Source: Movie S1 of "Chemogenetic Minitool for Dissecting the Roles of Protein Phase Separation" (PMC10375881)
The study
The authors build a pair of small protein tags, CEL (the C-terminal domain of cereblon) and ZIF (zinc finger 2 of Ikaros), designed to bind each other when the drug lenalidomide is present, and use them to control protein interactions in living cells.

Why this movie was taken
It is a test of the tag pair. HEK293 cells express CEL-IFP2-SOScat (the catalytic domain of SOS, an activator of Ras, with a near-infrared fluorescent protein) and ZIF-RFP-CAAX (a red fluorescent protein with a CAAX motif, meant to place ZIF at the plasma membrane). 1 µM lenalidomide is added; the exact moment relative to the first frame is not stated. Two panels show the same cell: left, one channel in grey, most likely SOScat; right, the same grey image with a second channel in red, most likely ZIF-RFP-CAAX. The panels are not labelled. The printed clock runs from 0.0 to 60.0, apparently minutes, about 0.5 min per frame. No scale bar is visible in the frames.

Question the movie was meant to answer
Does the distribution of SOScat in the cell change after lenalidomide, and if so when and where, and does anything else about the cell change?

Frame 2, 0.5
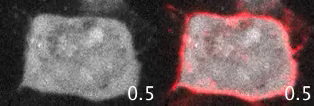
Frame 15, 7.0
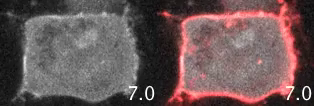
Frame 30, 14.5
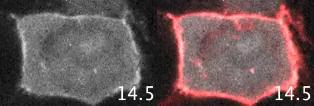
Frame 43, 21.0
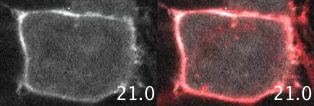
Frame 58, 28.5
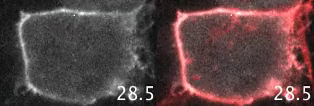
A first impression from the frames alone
SOScat recruitment in two phases, possibly with a self-reinforcing second phase. Seen: a partial SOScat rim forms by 7.0, the interior then barely dims to about 13, and most of the loss follows between about 15 and 24. Simple drug entry and one-step CEL-ZIF binding would predict a single smooth decay. Established: the SOS catalytic domain has a second, allosteric site that binds Ras-GTP, which helps retain it at membranes and raises its activity. Inference: glued SOScat may first make Ras-GTP, which then helps hold more SOScat at the membrane. Uneven drug mixing, a second drug dose or a focus change could give the same curve.

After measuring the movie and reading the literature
Protein moves to cell edge, pauses, continues
In the one cell filmed (1 of 1), a drug-recruited SOS fragment left the cell interior in two steps separated by a pause of about seven minutes; what caused the pause (uneven drug arrival, a change of cell shape or focus, or SOS feedback) was not tested.

The cause of the two phases cannot be tested with these files: there is one cell, no SOScat mutant, no SOS-free membrane control, no z-stack and no logged drug time. What follows holds for 1 of 1 cell.

Lenalidomide should glue a CEL-tagged SOS fragment to a membrane-anchored ZIF tag, so the fragment leaves the interior and lines the edge. The first reader saw this happen in two steps. The pixels agree. Interior signal falls from 135 to 98 by 8 min, stalls until 14.5 min, then falls to 47 by 24 min: 40%, 5% and 51% of the total loss. Rim excess over neighbouring cytoplasm gains, stalls and gains at 3 of 3 edges measured; a real dip in the stall is clear only at the top edge. Repeated frames, a sudden shift and bleaching do not explain it, and slow nuclear emptying does not fit.

Several measurements weaken a simple binding story. Raw rim brightness does not rise in the second phase, so that gain depends on subtracting a falling cytoplasm. Cell area rises, stalls and rises on the same schedule, and in-plane total falls from 1,021 to 724 in the second phase. During the stall, grey and red interior signals wobble together (r=0.74), as an optical change could do. The red rim is clipped and cannot serve as a focus control.

Feedback is therefore unproven. Purified SOScat prefers membranes with Ras-GTP, so the idea is reasonable, but this fragment is SOS2, whose allosteric activation is undefined. ERK reporter droplets are visible by about 4 min in the one such movie with drug and ZIF, in other cells, suggesting Ras-GTP long before the second wave. Feedback predicts acceleration and does not by itself give a seven-minute stall.

Drug added by hand at the start of imaging may not have reached this cell as a clean step, and the CEL-ZIF bond follows drug within minutes. I put this at about 40%, with shape or focus change at about 35%; the smooth SOS-free droplet curve in Fig. 2D counts against the former.

The paper reports arrival within 3-5 min and later accumulation; Fig. 1C shows only before and after. The pause is absent from what I read; Fig. S1 was read only as caption and labels. Nearest work is PMC11480760, in vitro. What remains new is a pause in one cell, cause unknown, of low interest until repeated.

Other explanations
(1) Cell spreading, height or focus change shaping the curve, about 35%. For: area goes up, pauses and goes up on the same schedule; edges move outward at about 11-18 min; in-plane total falls about 29% in phase 2 although whole-cell fluorescence is reported nearly unchanged (Fig. S3); raw rim brightness does not rise in phase 2. RasGEF recruitment can cause spreading (PMC10363612), so spreading may be a consequence. Against: rim excess rises at 3 of 3 edges while the interior falls, not uniform dimming. Z-stack missing. (2) Ras-GTP feedback through the SOS allosteric site, about 12%. For: left excess/free ratio rises from 2.6 (13 min) to 10 (22 min); purified SOScat prefers Ras-GTP membranes (PMC11480760). Against: construct is SOS2, whose allosteric activation is undefined (PMC8234257); ERK-SPARK droplets are visible by about 4 min in 1 movie, S2, so Ras-GTP was probably present about 10 min before phase 2 (different cells); feedback predicts acceleration and not by itself a 7-min pause; rim gain is slower in phase 2 than phase 1 at 2 of 3 edges, not distinguishable at the bottom. No mutant filmed. (3) Pure display, bleach or splice artefact, about 5%. (4) New ZIF-CAAX sites, about 5%: untestable, red is clipped. (5) Cytoplasm empties first, nucleus later, about 3%: nucleus/bottom ratio stays about 0.9-1.05 to 20 min; nucleus/left wanders 1.0, 0.84, 0.95, 0.78, which is lower and not higher as a nuclear lag would need.

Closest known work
Nearest for the proposed mechanism: PMC11480760 (opened, introduction and first result): purified SOScat binds Ras-GTP membranes better than Ras-GDP membranes, called direct positive feedback, while receptor-recruited full-length SOS is insensitive to Ras state. Same mechanism; differs in being in vitro, without forced tethering and without a two-step curve. Left as new: only the pause and second wave in one living cell, cause unknown. Source PMC10375881 (opened in part): reports recruitment by 3-5 min and later accumulation in the same movie. PMC5658395 (opened, passages): single-molecule SOS on living cells with REM-domain mutants; full-length SOS after EGF. PMC8234257 (opened, passages): SOS2 allosteric activation undefined. PMC10363612 (opened, passages): recruited RasGRP4 spreads cells. PMC9023742 (abstract opening only): simulated SOScat-Ras feedback.

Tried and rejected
Grey-only edge finder failed at the top edge and after about 24 min; replaced by edge-aligned profiles. Left-edge excess before 3 min is unreliable (negative, -235 to -299). Red R-G rim as focus/bleach control rejected because the merge is clipped. Neighbour as illumination control is weak: noisy and may itself express the tags. Spot-fraction measure on S2-S5 includes text and edges; in S2 it rises from 0.14 to 0.24-0.28 at 4-5 min, while S3 and S4 drift down, but I rely on the visible droplets. The hot pixel can be followed only from 15 min, so it does not itself rule out a stage change before then. Nuclear lag and splicing were contradicted. Searches 19, 23, 31, 33, 36 gave nothing closer; older SOS feedback work may be outside the open subset.

